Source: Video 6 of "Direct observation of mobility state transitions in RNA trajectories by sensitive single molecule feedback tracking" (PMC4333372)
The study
The authors track single RNA particles in 3D in living Chironomus tentans salivary gland cell nuclei by light sheet microscopy, with a piezo stage moved to keep one particle near focus.

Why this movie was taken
To follow one Balbiani ring (BR2.1) mRNA particle in the region of the nuclear envelope. Glands were explanted and nuclei microinjected with dye-labelled antisense oligonucleotide. Upper panel: raw particle signal (red) over reference images of the nuclear envelope (green, from injected NTF2-Alexa546) and, probably, the polytene chromosome (blue here; SYTOX Green DNA stain; the caption calls it cyan). A small square, red or green, is overlaid; its colours are not explained. Field 30.72 µm wide; the side bar gives z in µm. Lower panel: 3D rendering of envelope (green) and chromosome (cyan), axes in µm, where the trajectory is plotted. Reference structures are not live signal. Tracking interval 16.5 ms; the printed number is probably milliseconds.

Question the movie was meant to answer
How does a single mRNA particle move in this region over time, and where is it relative to the reference structures?

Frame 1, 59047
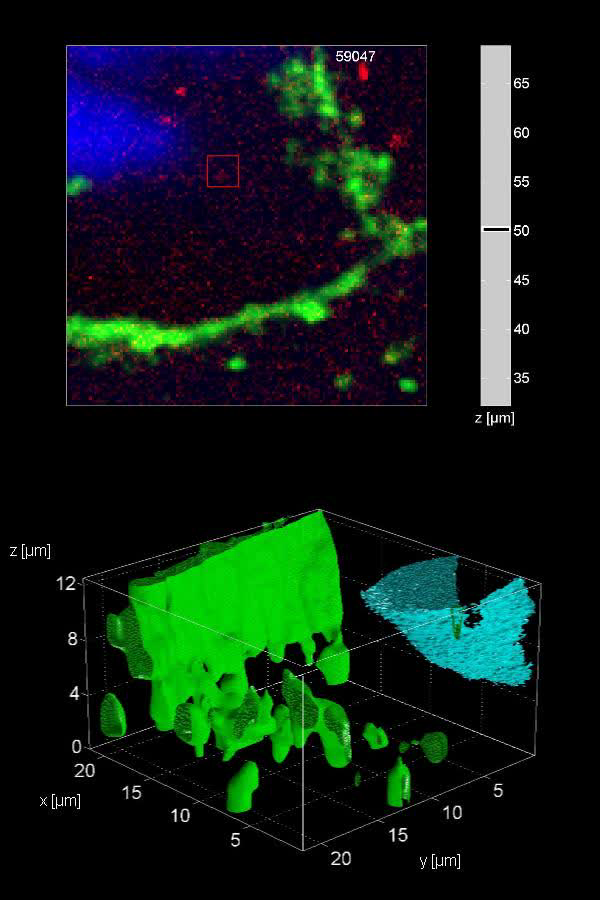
This is the nucleus of a larval salivary gland cell that makes silk-like secretory proteins. In *Chironomus*, giant Balbiani ring genes on a polytene chromosome produce very long transcripts, which are packaged with proteins into mRNPs about 50 nm across. Earlier work shows that these particles leave the gene, spread through the nucleoplasm by irregular diffusion, and partly unfold as they pass through nuclear pores (PMC5501912). Here dye-labelled antisense oligonucleotide marks BR2.1 RNA, while NTF2, which binds pore proteins, outlines the envelope. The experiment asks whether one particle diffuses freely, slows or pauses, and whether it meets the envelope.

At this moment no RNA particle has yet been marked with a position or a trajectory. The square encloses only a weak signal in open nucleoplasm, a few micrometres from the edge of the probable chromosome and roughly 12 µm from the continuous envelope below it. This is probably a dim or slightly out-of-focus RNP that the tracking has not locked on to; it is certainly not at a pore. A small mark beside the chromosome in the 3D view is drawn like the envelope, so it is probably a fragment of NTF2-labelled reference structure, not a trajectory. Brighter spots elsewhere are probably other labelled RNPs. One frame cannot reveal mobility, nor show that any particle has just left its gene.

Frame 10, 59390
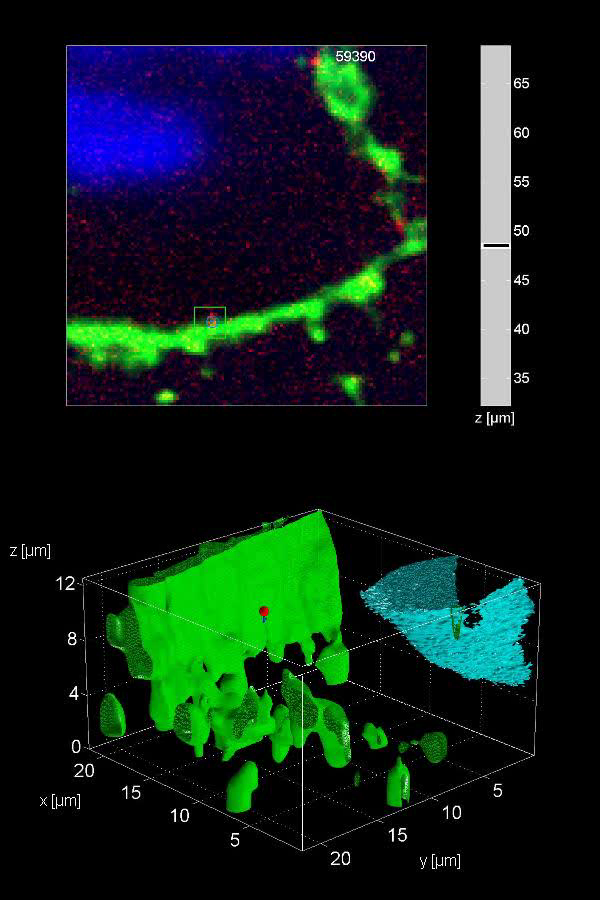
The BR2.1 mRNP now being followed sits on or just inside the nuclear envelope, where a particle must come to meet a pore. It is first marked there at clock 59312 and stays within about half a micrometre laterally by 59390, while the stage shifts by roughly 1 µm in z, probably refocusing on it. With the clock in milliseconds, an mRNP diffusing in nucleoplasm could also move this little in about 80 ms, so slowing, pore binding and a chance encounter remain possible.

This is a different particle from the weak one in open nucleoplasm. That RNP is still visible at 59203, when the search area widens briefly, and its square is empty while the envelope particle is already marked. A single mRNP would have had to cross 12 µm in about 0.1 s, far beyond the diffusion coefficients of at most about 2 µm²/s measured for these mRNPs in the same glands (PMC2909143). The envelope's altered outline reflects the new reference slice, not nuclear remodelling.

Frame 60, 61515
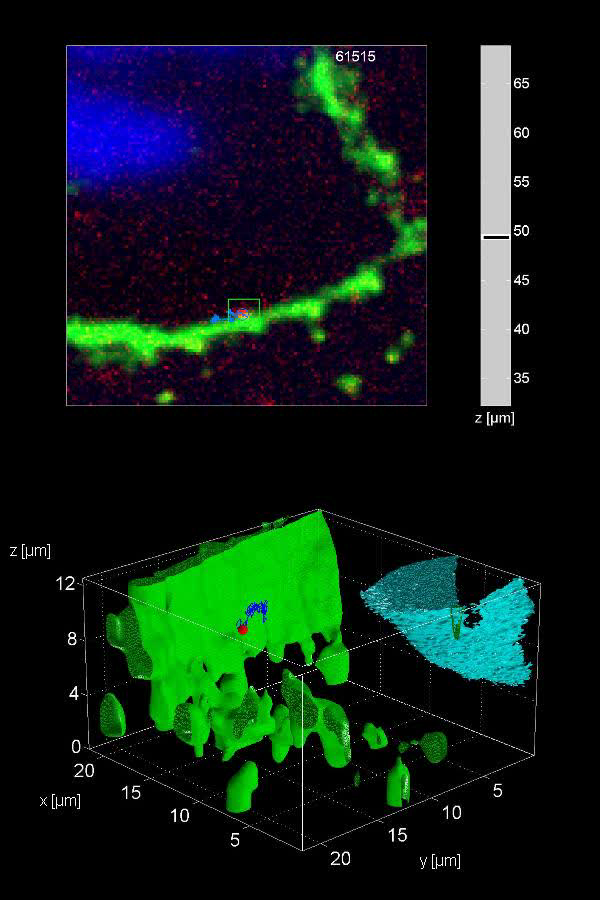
The BR2.1 mRNP lingers, then wanders along the nucleoplasmic side of the envelope without visibly crossing it. Until about clock 60156 it stays within roughly half a micrometre laterally; by 60484 it has moved about 1.5 µm along the envelope, then it partly backtracks and advances again. It ends about 2.7 µm from where it was at 59390. Its depth reading scatters by several tenths of a micrometre from frame to frame, but its running level shifts by about 1 µm in the last half second (clock in milliseconds), so it also travels in depth.

The reversals suggest diffusion rather than directed transport. The travel rules out one pore holding it throughout. The early slow phase could be transient binding at a pore or its basket, hindrance by nearby structures, or a chance small excursion, which plain diffusion produces often. In earlier work on these glands, 60 to 75% of mRNP contacts with pores ended with return to the nuclear interior (PMC5501912), and this may be one such search. The static reference cannot resolve individual pores or show actual contact.

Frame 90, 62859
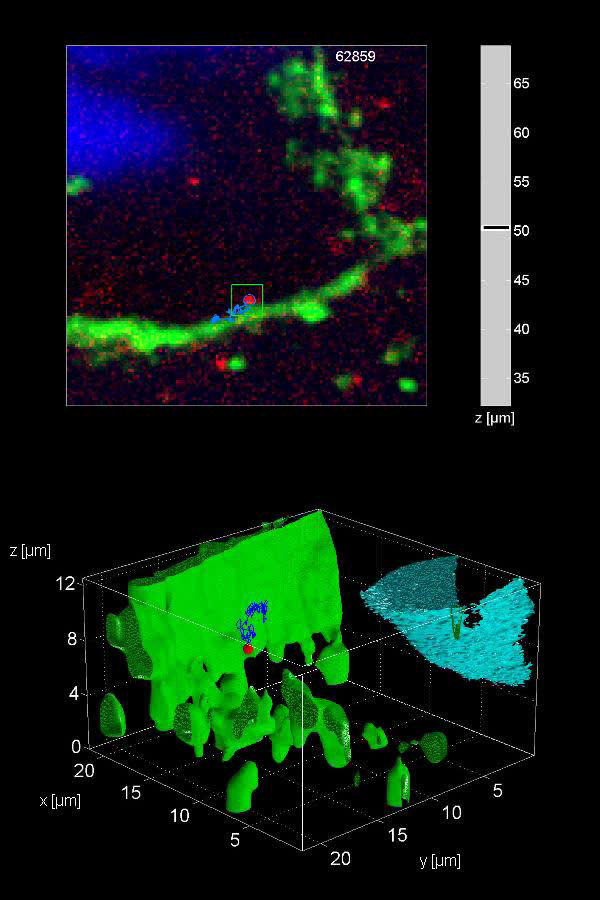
The BR2.1 mRNP is probably drifting off the envelope back into nearby nucleoplasm, with no sign of export. It first backtracks about 0.8 µm by clock 61734, and the later moves between the views are mostly 0.2 to 0.7 µm laterally. By 62859 it lies about 1.3 µm from its 61515 position, mostly on the nucleoplasmic side, with a gap of roughly 1 µm from the reference envelope. In depth its running level shifts by only about 0.7 µm over this interval; the larger excursions are single-frame readings that the next frame mostly undoes. Near 62015 the search window is drawn briefly towards another labelled spot on the envelope nearly 2 µm away, but the marker stays on the original particle.

The irregular lateral steps look like slow diffusion without a lasting anchor, and they weaken the case for stable pore binding. Earlier work on these glands found discontinuous mRNP movement even in chromatin-free nucleoplasm, so slowness alone does not imply pore contact. Failure to engage a pore and simple wandering remain equally possible. Labelled spots beyond the envelope are separate from this trajectory, so they are not evidence that it was exported.

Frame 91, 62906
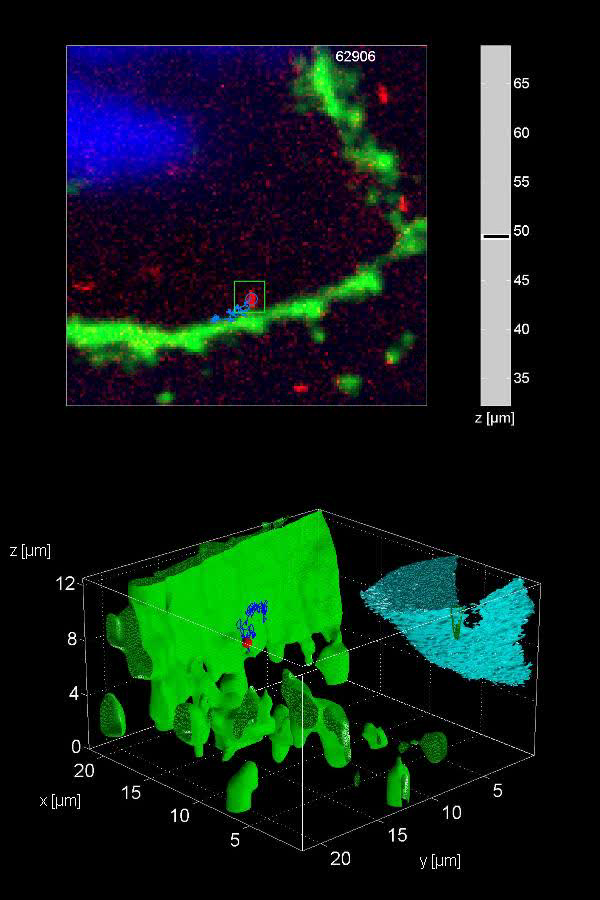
The BR2.1 mRNP stays in the nucleoplasm just inside the envelope, still tracked and not exported. Over about 47 ms (clock in milliseconds) it moves only about 0.2 µm laterally and keeps its gap of roughly 1 µm from the reference envelope, so it neither returns to a pore nor heads into the nuclear interior. The 3D view puts it about half a micrometre back towards its earlier path and the stage shifts by nearly 0.9 µm, but depth readings have scattered by this much between frames all along, so a real move in depth is not shown. Its signal is stretched because a labelled particle probably changes shape with depth in this microscope, and refocusing lags behind the stage step.

So small a lateral step fits the slow diffusion already seen, and cannot separate it from brief hindrance. The envelope's thinner, more continuous outline comes from a different reference slice, and the changed set of other labelled spots probably reflects the new focal plane plus their own movement.

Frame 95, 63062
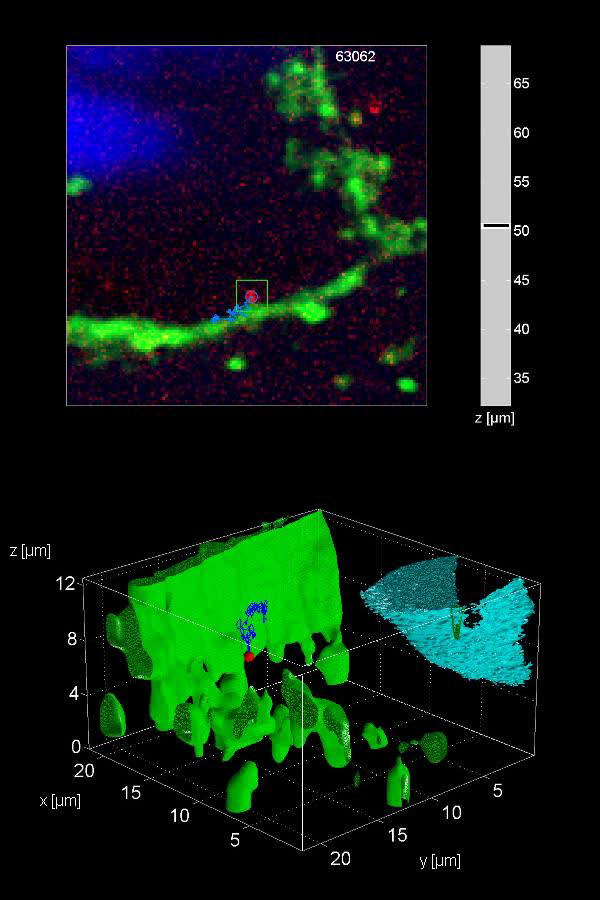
The BR2.1 mRNP stays in the nucleoplasm beside the envelope and hardly moves. Over about 156 ms (clock in milliseconds) its net lateral change is only about 0.2 µm and its gap from the reference envelope stays near 1 µm, so a pore is unlikely to be holding it and nothing indicates export.

At clock 63062 the marker is plotted about 1 µm away in depth, one of its largest single readings, with the stage shifting by a similar amount. Taken literally this would be a fast step parallel to the steep envelope. However, depth readings have scattered by about 0.4 µm from frame to frame, the running depth has not changed since 62859, and there is no matching lateral motion. Depth-localisation error, carried over into the stage feedback, is therefore the more likely cause. A short period of small lateral steps is expected from slow diffusion as well as from brief hindrance by nearby nuclear structures.

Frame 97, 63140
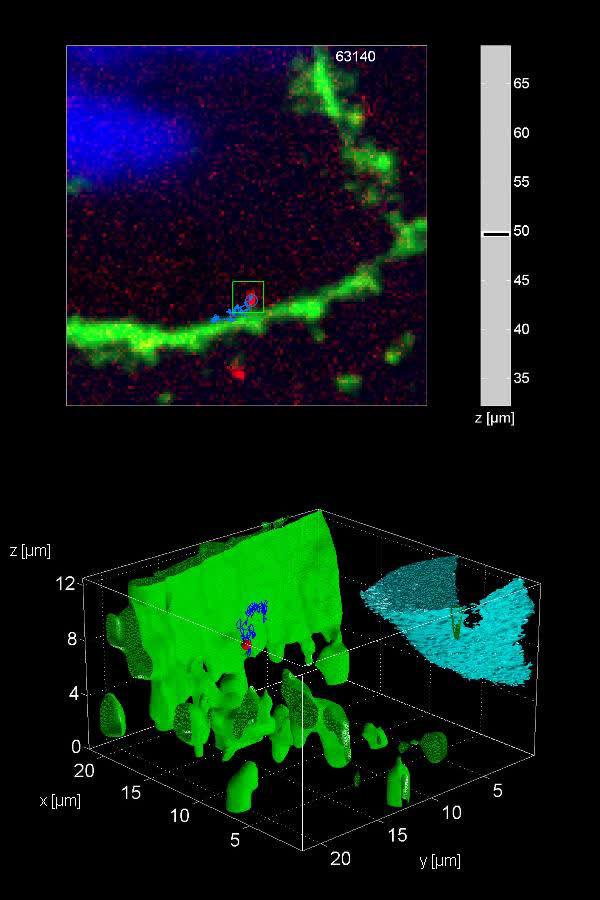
The BR2.1 mRNP remains in the nucleoplasm beside the envelope, without visible net travel. In about 78 ms (clock in milliseconds) it shifts only about 0.3 µm laterally, leaving a gap of roughly 1 µm from the reference envelope, so it neither engages a pore nor escapes inward. Its plotted depth falls back by roughly 0.8 µm, cancelling most of the preceding jump, and the stage follows.

A jump that is undone at once is the usual sign of depth-localisation error, so it is weak evidence that the particle travelled along the envelope and back. The signal is stretched along one axis and extends beyond the marked position. In this movie such stretching follows stage steps, so it probably reports a depth offset from focus rather than motion during the exposure. A labelled spot that appears on the cytoplasmic side does not show export, because the tracked mRNP is still marked inside the nucleus.

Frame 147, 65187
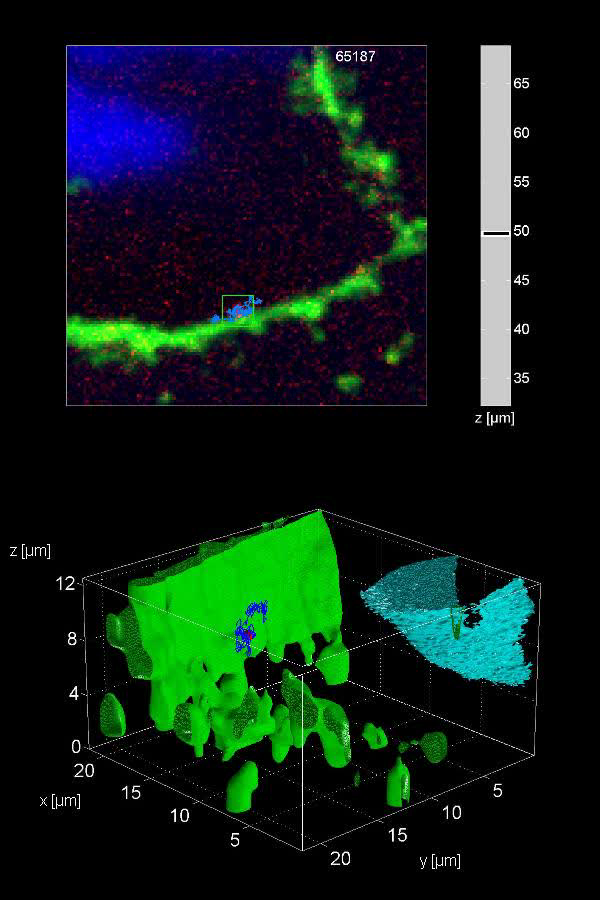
The BR2.1 mRNP returns to the envelope and then lingers there, still without visible export. It first moves just under 1 µm along the envelope, also drifting slightly inward. By clock 63843 it has turned back, and by 64500 it lies against the inner edge of the reference envelope, closing the gap of roughly 1 µm. From about 64172 to 65187, roughly 1 s with the clock in milliseconds, it drifts back by only about 1 µm, overlapping its earlier track.

This revisiting weakens the earlier idea that it was drifting back into the interior. Repeated weak contacts with pore baskets, hindrance by nearby structures or slow diffusion could each hold it in this zone, but its continued wandering argues against one pore anchoring it. Its signal also dims, through bleaching or defocus perhaps, so late positions are less certain.

Meanwhile a second, bright labelled RNP appears at the cytoplasmic margin of the envelope at 64203, less than 2 µm away. It lingers there for about 0.3 s, at times overlapping the envelope band, stands clear of the band at 64531 and is then lost. Both particles are visible together, so it is not the tracked mRNP exported. It could be an RNP leaving a pore or one touching the envelope from the cytoplasm; no path from inside is seen.

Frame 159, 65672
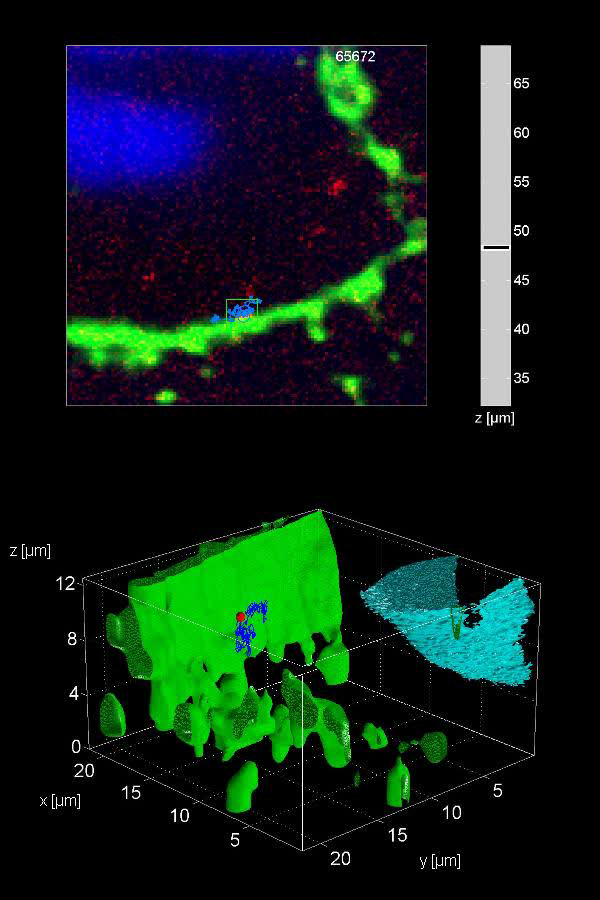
The BR2.1 mRNP stays at the inner edge of the nuclear envelope, without visible export. Between clocks 65187 and 65593 (about 0.4 s with the clock in milliseconds) it shifts laterally by only about half a micrometre or less, and its signal repeatedly overlaps the envelope's nucleoplasmic margin. This extends its stay to roughly 1.5 s, which would suit hindrance or brief pore-basket contacts; earlier work on these glands found that pore interactions last from 65 ms to several seconds (PMC5501912). Slow diffusion beside a barrier remains just as possible.

By 65672 its plotted depth and the stage have shifted by more than 1 µm with little lateral change. Part of this may be a real slow drift, because the running depth has moved by under 1 µm over the interval. The rest lies within the frame-to-frame scatter, so the jump is not evidence of release from a pore.

The returning signal suggests that defocus, rather than permanent bleaching, caused much of the earlier dimming.

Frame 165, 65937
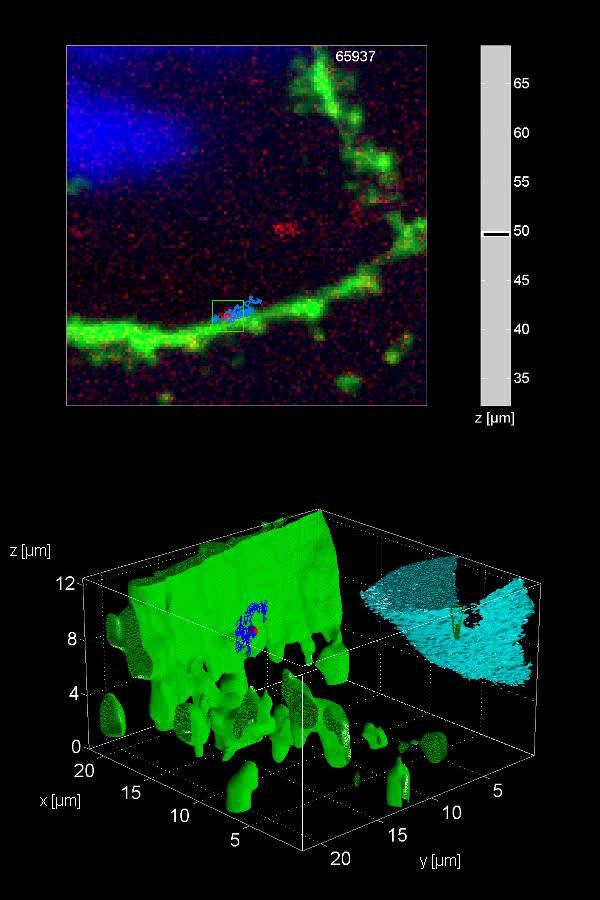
The BR2.1 mRNP stays at the envelope's nucleoplasmic side but probably slips along it and lifts slightly off, still without visible export. Until clock 65750 its signal overlaps the envelope margin; by 65781 it shows just inside, and by 65937 it has moved roughly 1.2 µm along the envelope, back over its earlier track. This drift fits release from a brief contact or hindrance, or unbound diffusion beside a barrier, but not continuous holding by one pore. The static outline cannot distinguish these, especially as its slice also changes.

In depth, the readings flip back and forth by up to about 1 µm within tens of milliseconds, and the stage mirrors them, while the running level barely changes. These flips are the scatter expected from depth-localisation error and feedback, so the depth jump at 65672 was not a lasting move, and the later readings up to 65937 are no better evidence of travel in depth.

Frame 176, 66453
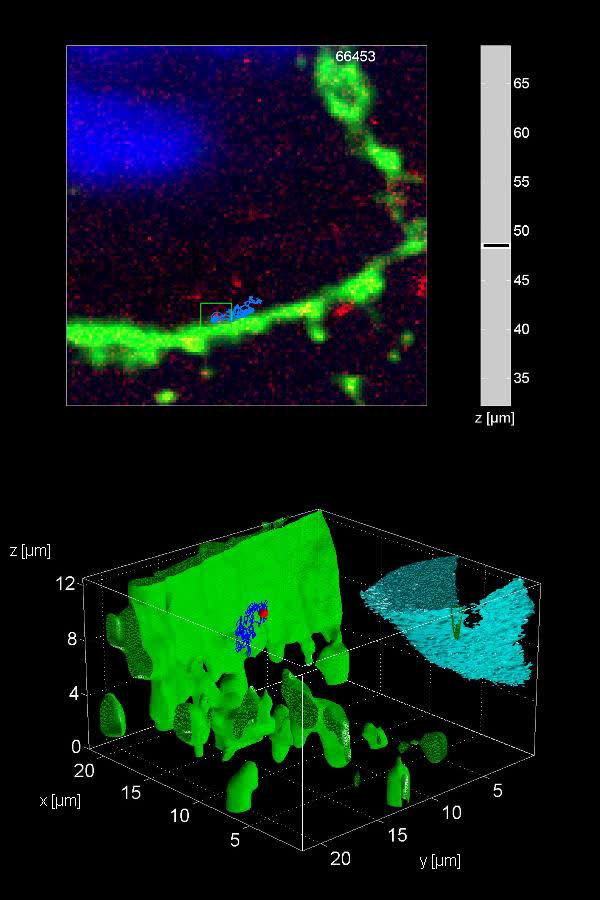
The BR2.1 mRNP keeps wandering along the nucleoplasmic side of the envelope, without visible export. It barely moves laterally until about clock 66093, then drifts to the far end of its earlier track, about 1 µm in all over roughly half a second (clock in milliseconds). It stays within about half a micrometre of the envelope's inner margin. In depth the end readings differ by more than 1 µm, but the running level changes by only about half that.

Because the small lateral steps accumulate gradually, a localisation jump is less likely to explain the lateral shift. They fit slow diffusion beside a barrier, possibly with brief pore-basket contacts, and again argue against one pore holding the particle. A run this short in one direction can arise by chance and does not imply transport. The faint signal at 66453 makes the final position less certain. The spot just outside the envelope lies about 11 µm away, so it is not this particle exported.

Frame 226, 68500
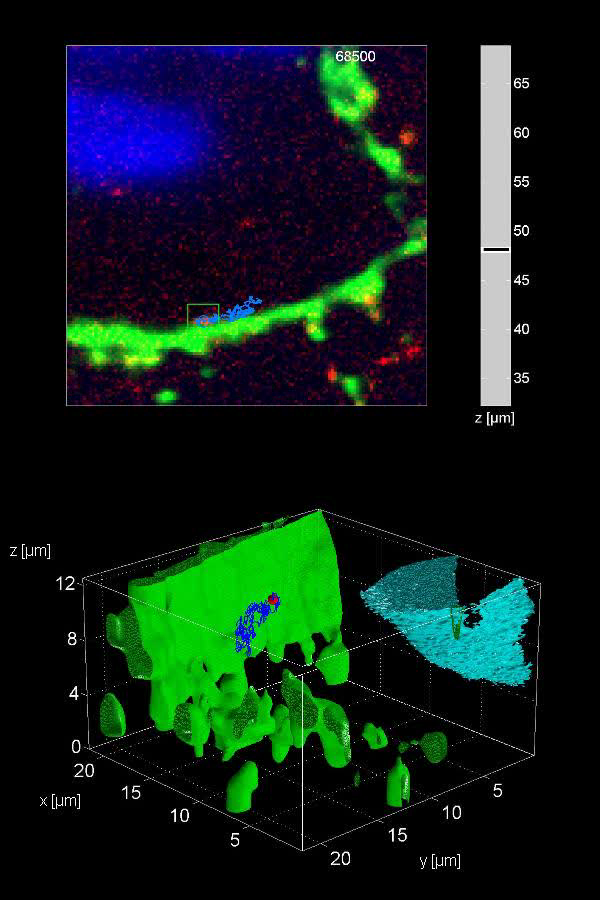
The BR2.1 mRNP travels into a new stretch along the envelope and then lingers again, still on the nucleoplasmic side without visible export. It shifts only about half a micrometre laterally until clock 67140, then about 1.2 µm along the envelope by 67468, past the end of its earlier track. From there to 68500, roughly 1 s with the clock in milliseconds, its sampled positions stay within about 0.7 µm at the envelope's inner margin, with partial backtracking and only modest depth changes.

This slow, faster, slow sequence could be discontinuous mRNP diffusion, but a particle of unchanging mobility also shows such alternation over a second or so. The move to a new site rules out one pore holding the particle throughout. The new lingering could mean weak pore-basket contacts, hindrance near the envelope, or chance return. Signal overlapping the reference margin near 67781 suggests closeness but does not show pore engagement, since both lie within optical blur. The bright nucleoplasmic spot seen at 66765 and 67140 is a separate, distant particle.

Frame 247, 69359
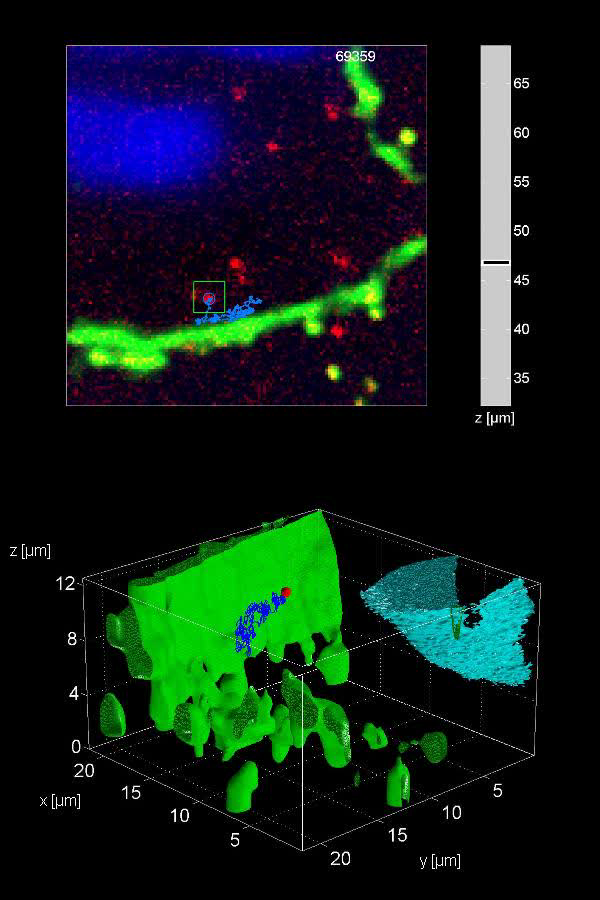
The BR2.1 mRNP leaves the envelope and moves back into the nucleoplasm, so this encounter also ends without visible export. By clock 68625 it has stepped roughly 0.9 µm inward, its fastest move here, then edges further in. From 68937 to 69359 its sampled positions stay within about 0.6 µm laterally. It ends about 2.3 µm from the reference envelope, as a compact signal clearly separated from the margin and farther from it than in earlier views. Its running depth shifts by about half a micrometre, beneath larger frame-to-frame scatter.

Lingering followed by a quick step away could mean release from weak pore-basket contacts or nearby hindrance, but a diffusing particle can also leave by chance. Slow movement this far out is unlikely to be pore binding. In these nuclei even inert dextran of similar size has a slow fraction, attributed to crowding (PMC2909143). The brighter RNP signal nearly 4 µm away, deeper in the nucleus, is separate from this trajectory.

